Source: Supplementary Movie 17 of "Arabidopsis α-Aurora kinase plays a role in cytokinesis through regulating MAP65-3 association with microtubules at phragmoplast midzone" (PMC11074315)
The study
The authors ask whether α-Aurora kinase has a role in cytokinesis in Arabidopsis thaliana, and whether it acts on MAP65-3, a protein that cross-links microtubules in the phragmoplast, the array that builds the new cell plate between daughter cells.

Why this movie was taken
It shows root-tip cells of 5-day-old aur1 aur2 seedlings, a double mutant with reduced α-Aurora function. They express MAP65-3DD-GFP, a version altered at two serines (528 and 570) to mimic phosphorylation. A companion movie shows the non-phosphorylatable AA version. Left panel: MAP65-3DD-GFP, in grey. Middle: FM4-64, a membrane dye outlining cells and marking the cell plate, in grey. Right: merge, GFP green and FM4-64 red; overlap looks yellow. Confocal imaging, one frame every 30 s, clock in min:s, 00:00 to 20:00. The scale bar is probably 5 µm (given for the matching figure, not the movie).

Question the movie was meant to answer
Where is MAP65-3DD-GFP relative to the cell plate over time in aur1 aur2 cells, and how does the cell plate change?

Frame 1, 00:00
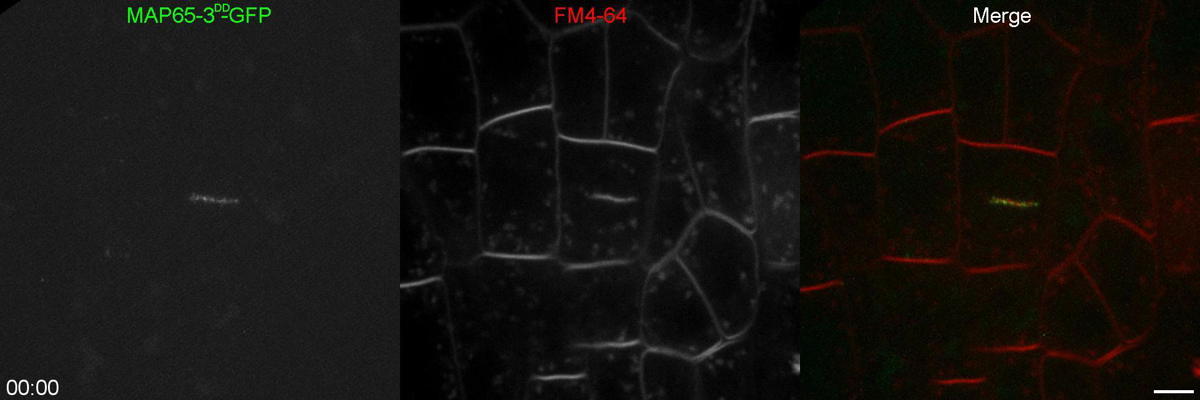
A root-tip cell is partway through cytokinesis, building a new wall from its centre outward. In plant cells generally, two opposed sets of phragmoplast microtubules guide vesicles to the midplane, where they fuse into a cell plate. MAP65-3 cross-links the overlapping microtubule ends there. As the plate matures in the middle, microtubules disassemble behind the advancing front and reassemble at its edge, so a disc becomes a ring that expands until the plate fuses with the parental wall. Cross-linkers must therefore let go centrally while still holding microtubules at the margin, and phosphorylation is a plausible release switch. Here α-Aurora function is reduced, and the DD substitutions mimic phosphorylation at S528 and S570, so the movie asks whether this version redistributes and the plate expands without full kinase activity.

At present MAP65-3DD-GFP forms a thin, punctate band about half the cell's width, and the clearly FM4-64-stained plate within it spans about 40%, with both edges free of the side walls. GFP runs along essentially the whole plate, including its middle, so the mimic still binds the midzone in this section. That fits a disc-stage phragmoplast, although an optical section grazing the rim of a ring would also look continuous, and microtubules are unlabelled. Neighbouring cells lack a comparable band, consistent with MAP65-3 concentrating at the midzone only during division.

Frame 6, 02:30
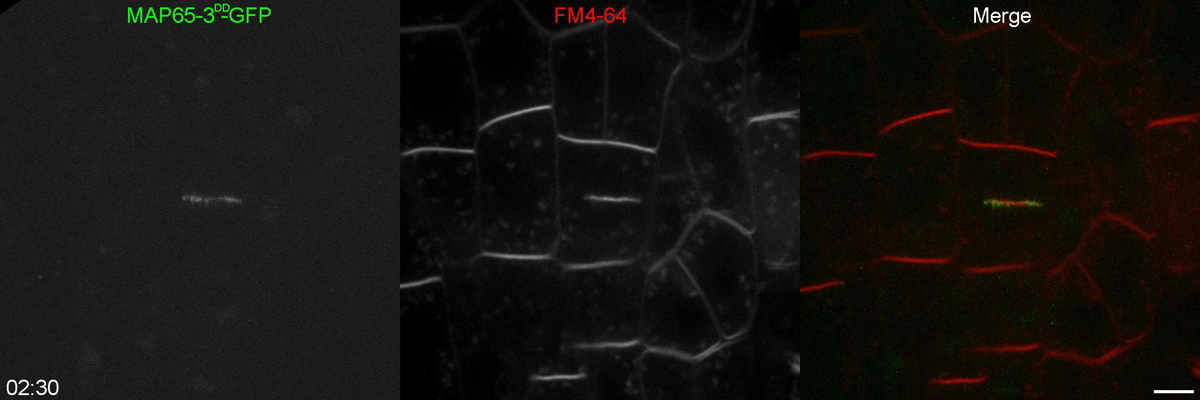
The phragmoplast looks wider at 02:30, but the optical section shifted through the tissue at the same moment, so real growth is not yet shown. MAP65-3DD-GFP stayed close to 5 µm wide until 02:00, if the scale bar is 5 µm, then measured about 7 µm (60% of the cell's width) one frame later, improbably fast for plate expansion. Neighbouring walls changed sharpness in the same step. The FM4-64-stained plate is straighter and more continuous than at the start, as expected when delivered vesicles fuse into a coherent sheet. The mimic reaches slightly past this membrane at both ends, so cross-linked microtubule overlaps probably lead the plate margin.

MAP65-3DD also drops by roughly 40% along the middle in that single step, while both ends stay bright. A section near the rim of a ring gives a short, evenly labelled strip, whereas one nearer its centre gives a wider strip with a weaker middle. Central release may therefore already have begun, hidden by the earlier section, or may be starting now. No clear central gap has formed, and both edges are still free of the parental walls.

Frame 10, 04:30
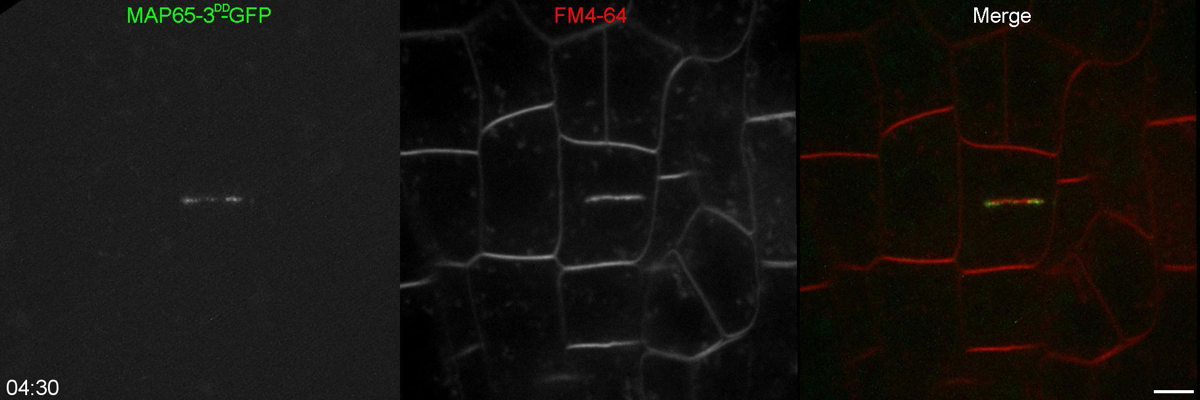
The phragmoplast now shows a ring-like arrangement, as MAP65-3DD-GFP thins over the middle of the plate and stays concentrated towards both ends. Between 02:30 and 04:30 the central signal falls by a further 40% or so, leaving two punctate segments joined by weak residue, while GFP over the whole band falls by less than 10% and its width hardly changes. This argues against uniform bleaching and against the section shift at 02:30 as the only cause, though focus is still settling. Probably central microtubule overlaps are being dismantled as the plate matures, letting the mimic go, though whether MAP65-3 leaves first or with its microtubules cannot be seen.

The GFP tips have barely advanced. The FM4-64-stained plate has extended by just under 1 µm in total to nearly meet them, suggesting that vesicle fusion is filling in territory the phragmoplast already held. Both edges remain free of the side walls, but a faint separate GFP punctum now lies on the nearer side wall, level with the plate and more than 1 µm ahead of the phragmoplast tip. The cross-wall sharpening in the neighbouring cell carries no GFP band and is probably coming into focus.

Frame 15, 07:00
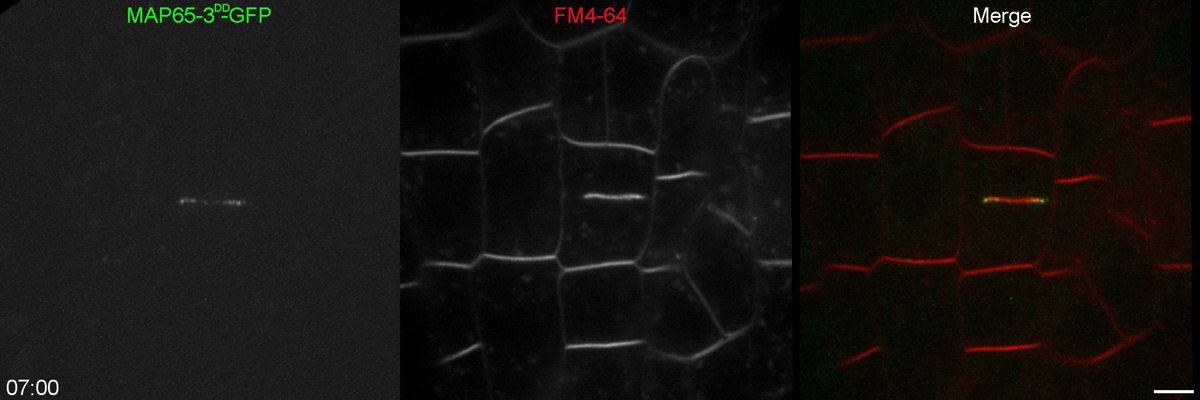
The phragmoplast holds its ring-like arrangement while the plate widens little, so this interval is more consolidation than expansion. MAP65-3DD-GFP remains strongest in two end segments, whose tips creep outward by only a few tenths of a micrometre. The FM4-64-stained plate brightens and now spans about two-thirds of the cell's width, suggesting that incoming membrane is mostly building up the existing sheet.

The GFP punctum on the nearer side wall peaks around 05:30 and is gone by 07:00, before the phragmoplast arrives. Sitting at the cortex in line with the plate, it may mark a short-lived microtubule overlap near the division site. In earlier work MAP65-3, unlike MAP65-4, did not persist at the cortical division zone through mitosis (PMC6421500), so a transient spot need not be a lasting landmark.

Weak GFP puncta persist across the middle, so central clearance is still incomplete. They could mark late microtubule overlaps, MAP65-3DD retained on the plate, or parts of the ring within the section's depth. Total GFP is nearly unchanged, so bleaching is not needed to explain the weak middle.

The slow advance could reflect reduced Aurora function or inefficient microtubule turnover, but this movie alone cannot separate these from a normal pause. Both margins remain unattached, with the plate nearer one side wall.

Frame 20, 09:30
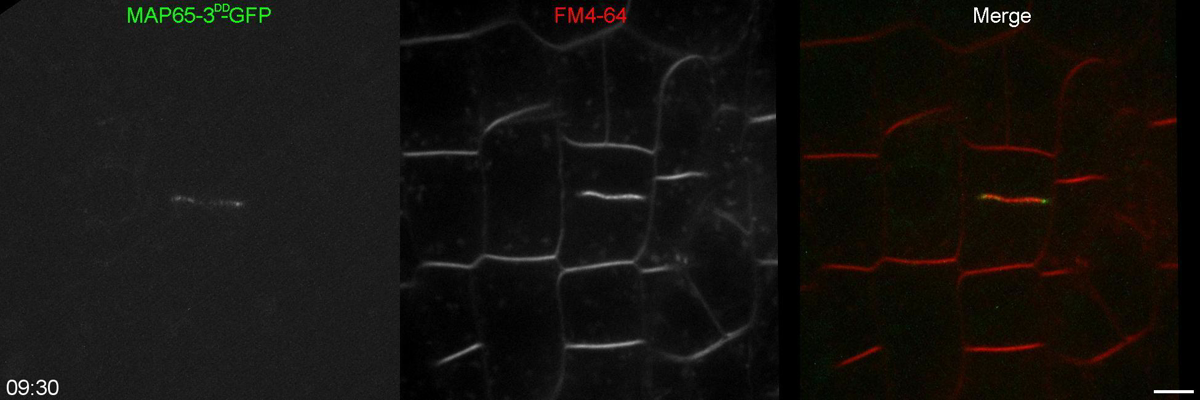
The plate is growing again, but slowly, and at both margins. The FM4-64-stained sheet now spans roughly 70% of the cell's width, and the MAP65-3DD-GFP tips have each advanced by about 0.2-0.4 µm if the scale bar is 5 µm. The plate lies off-centre, with the GFP tip only about 0.6 µm from the nearer side wall and more than 2 µm from the other. The two sides of the ring therefore have very different distances left, although neither is clearly growing faster.

MAP65-3DD-GFP moves with these margins. At the nearer edge it forms a compact spot just beyond the membrane, whereas on the opposite side it makes a longer segment largely overlapping the plate. The mimic therefore still marks the leading zone, while weak puncta persist centrally, so clearance remains incomplete.

The plate has also become gently wavy, with the farther end displaced towards one daughter cell. Young plates are flexible, so uneven phragmoplast forces or membrane delivery could bend it. Neither margin has reached the parental wall.

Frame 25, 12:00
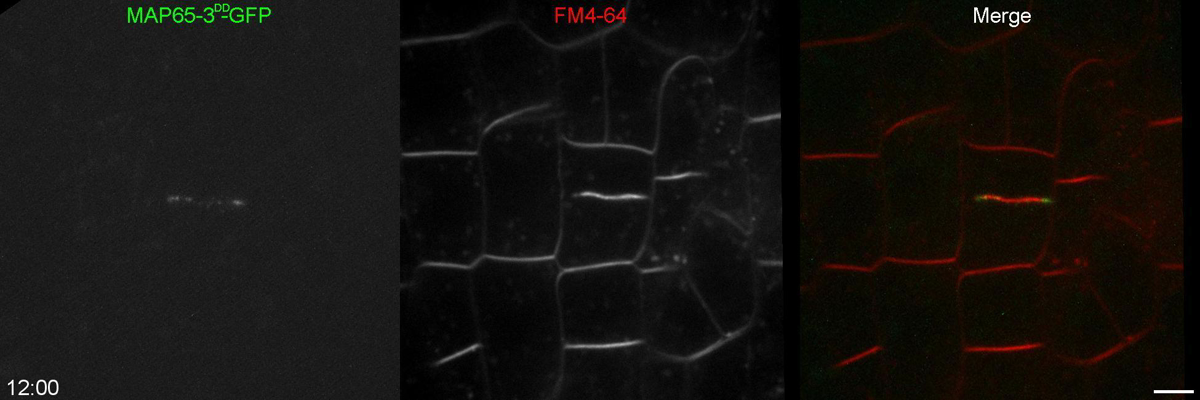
The phragmoplast is carrying the plate into the final gap before the nearer parental wall, still without clear attachment. The FM4-64-stained sheet now spans about 80% of the cell's width, up from roughly 70%. Both margins contribute to the approximately 1 µm gain, perhaps a little more at the one farther from its side wall, so the plate remains off-centre mainly because it started that way.

At the nearer margin, MAP65-3DD-GFP lies within about 0.3-0.4 µm of the side wall, close to the resolution limit, while the membrane ends just behind it. Cross-linked microtubules there are probably close to the cortex, where the last vesicles must still be delivered and fuse.

On the farther side, from about 10:00, MAP65-3DD builds a new cluster some 0.7 µm beyond the previous outermost one, which stays where it was. The front thus seems to advance by assembling fresh microtubule overlaps ahead of old ones, rather than by sliding existing clusters outward. Weak puncta persist centrally. The mimic tracks the expanding edge despite reduced α-Aurora function, although central clearance is still incomplete.

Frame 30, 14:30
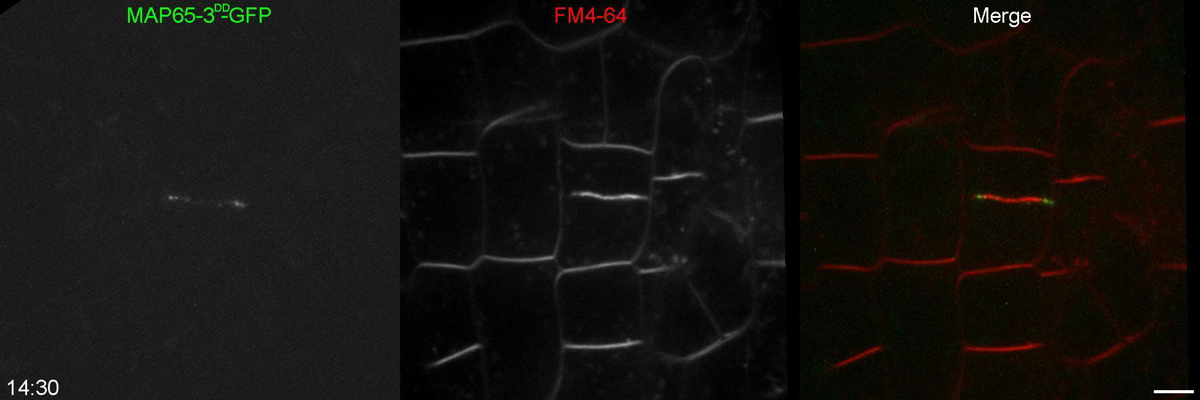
The phragmoplast has paused on its farther side while it meets the nearer parental wall, so the cell is filling out the plate more than widening it. The FM4-64-stained sheet spans a little over 80% of the cell's width, and its farther margin gained at most a few tenths of a micrometre.

At the nearer margin, MAP65-3DD-GFP now appears to touch the side wall, tilting slightly as it meets it, while the strongly stained plate membrane still stops just short. This fits cross-linked microtubules reaching the cortex first and final vesicle fusion lagging, though the offset is close to the resolution limit. The tilt could reflect guidance towards the cortical division site, but no marker for that site is present.

On the farther side, the outermost MAP65-3DD cluster grows clearly brighter without moving, while those just behind it fade. MAP65-3DD also thins further in the middle, leaving two clearer end segments joined by faint signal. Because total GFP is steady and the leading cluster brightens, bleaching does not explain the central loss. The mimic is still being lost centrally and gained or kept at the edge.

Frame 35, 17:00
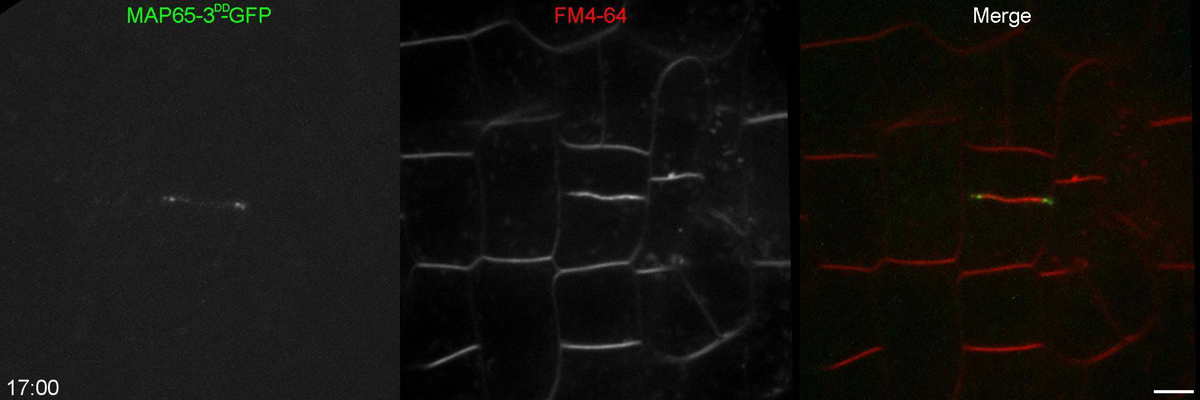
The phragmoplast is advancing again on its slower-to-arrive side, so the stall at 14:30 was a pause, not an arrest. A new, faint MAP65-3DD-GFP cluster appears from about 16:30, a little under 1 µm ahead of the bright one, which keeps its place. This repeats the earlier step and supports growth by new microtubule overlaps forming ahead of old ones. The new cluster lies about 1 µm from that wall, and the faint outer edge of the FM4-64-stained plate reaches about as far. The plate spans perhaps 85-90% of the cell's width.

At the opposite margin, MAP65-3DD-GFP persists as a compact cluster against the side wall, and the strongly stained membrane still ends just inside it. Cross-linked microtubules have probably stayed there to deliver vesicles for the final fusion, since early cortical contact has not led to prompt disassembly. Faint central puncta also remain, so the mimic is concentrated at the edges without being completely cleared from the middle. The plate keeps its gentle wave, and neither margin shows clear membrane continuity with the parental wall.

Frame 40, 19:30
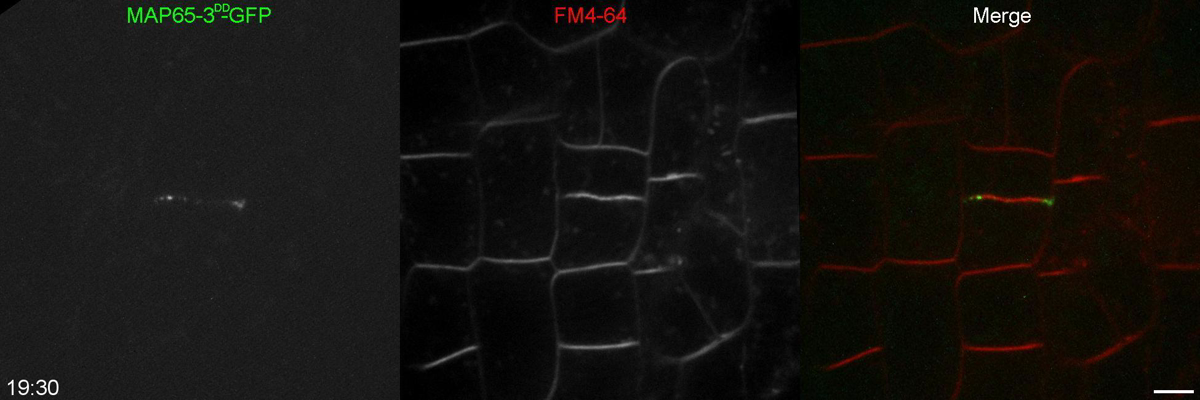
The phragmoplast now reaches, or nearly reaches, the cortex on both sides, so the cell is entering the attachment phase. On the lagging side, another faint MAP65-3DD-GFP punctum has appeared late in the interval, under 1 µm beyond the last and about 0.4 µm from the side wall. The brightest cluster on this side has not moved; it has intensified while still about 2 µm from the wall, so only a sparse front has arrived. The FM4-64-stained plate ends roughly 1 µm short of the wall, behind this foremost punctum, an order like that at the opposite side: cross-linker first, membrane after.

On that opposite side, MAP65-3DD-GFP persists and its cluster looks broader where it meets the wall, with a small extension along it. Microtubule overlaps may be spreading along the cortex as the plate edge is anchored, though at this resolution a slight tilt of the ring could look similar.

Faint central puncta remain. The mimic has therefore shifted largely, but not completely, from the middle to the edges despite reduced α-Aurora function. Fusion with the parental wall is still not demonstrated; without matched controls, neither can normal timing be.

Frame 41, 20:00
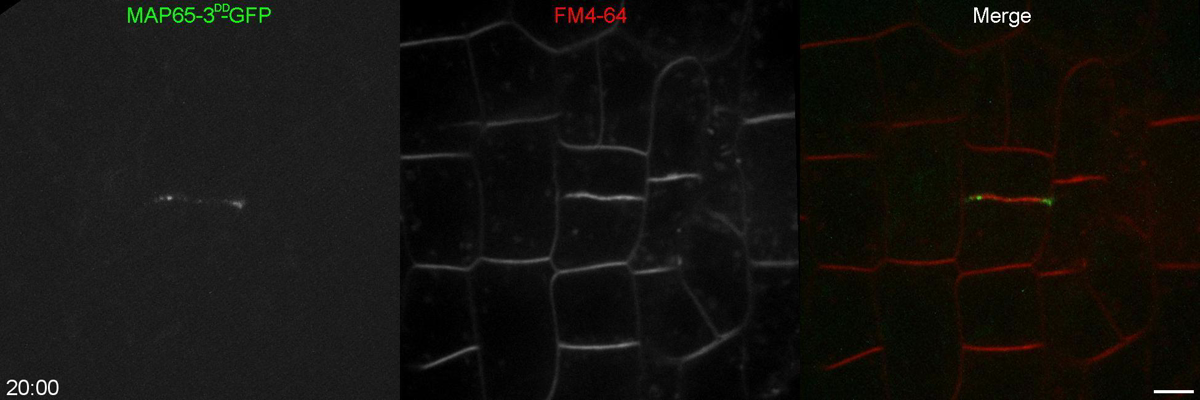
The cell did not visibly advance in these last 30 s: the phragmoplast stays at or very near the cortex on both sides, and the FM4-64-stained plate still ends just inside the MAP65-3DD-GFP at each margin. The cluster on the side that arrived first keeps its short extension along the parental wall, so that shape is not single-frame noise, although cortical spreading and a tilted ring remain equally possible. Slight sharpening of neighbouring membranes is a focus change.

The movie therefore ends before attachment is demonstrated. From 02:30, after the optical section shifted, the plate grew from about half the cell's width to about 90%, while MAP65-3DD became concentrated in two edge zones, with faint central puncta left. The continuous band of the first two minutes may partly reflect where the section cut the phragmoplast. The phosphomimic can thus accompany expansion and clear from the middle when α-Aurora function is reduced. Whether it does so better than the AA version, or restores normal speed, needs the companion movie and controls.

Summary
In a dividing root-tip cell, phragmoplast microtubules guide vesicles to the midplane, where they fuse into a cell plate, and MAP65-3 cross-links the overlapping microtubule ends. As the centre matures, the array normally opens from a disc into a ring that carries growth to the parental walls.

At 00:00 the plate spanned about 40% of the cell's width, with MAP65-3DD-GFP along its whole length. At 02:30 the optical section shifted: the band looked wider and its middle weaker within one frame, so part of the early change is viewpoint. Central GFP kept falling to 04:30, when the plate spanned about 60%. It widened little to 07:00, then reached about 80% by 12:00. MAP65-3DD appeared to touch the nearer wall by 14:30, growth on the far side paused, and a sparse GFP front nearly reached the opposite wall by 19:30. At 20:00 the membrane spanned about 90%, with fusion not demonstrated. If the bar is 5 µm, widening from 02:30 was roughly 4 µm, about 0.2 µm/min for both edges combined.

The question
The movie answers the descriptive question fairly clearly. MAP65-3DD-GFP thins centrally (04:30), then stays concentrated at or near both advancing margins (12:00, 17:00, 20:00), while the plate expands towards the walls. Central signal keeps declining in a stable section while edge clusters hold or brighten and total GFP changes little, so bleaching does not explain it. Central puncta persist, so clearance is incomplete.

It answers the mechanistic question only partly. In the companion aur1 aur2 movies, unmodified MAP65-3-GFP stayed along a misshapen plate for 10 min, and the AA version still lined much of a bent plate after 17 min, so the DD cell looks better cleared. These are single cells at different stages, so they cannot prove that the DD change is the cause or restores normal speed. Matched counts with wild type would.

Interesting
First, on the far side, MAP65-3DD advanced in steps: new clusters appeared ahead (about 10:00, 16:30 and 19:00-19:30) while older ones stayed in place, the inner ones fading. New microtubule overlaps probably form ahead of old ones. I am fairly sure of the pattern in this section. Faster imaging with labelled microtubules would test it.

Second, the plate started off-centre and both edges advanced at similar rates until the nearer one met its wall. Its GFP then persisted from 14:30 to 20:00. Unequal arrival need not signal a defect: attachment is not synchronous around Arabidopsis root plates (PMC10355833), and the paper's map65-3 cell with unmodified MAP65-3 also arrives on one side first. Whether persistence is prolonged needs many cells imaged until attachment.

Third, a GFP punctum sat on the nearer wall, level with the plate, from 04:30 to 06:30, over 1 µm ahead of the phragmoplast. It may be a transient cortical overlap at the division site. Confidence is moderate that it is real, low on its meaning. A division-site marker would help.

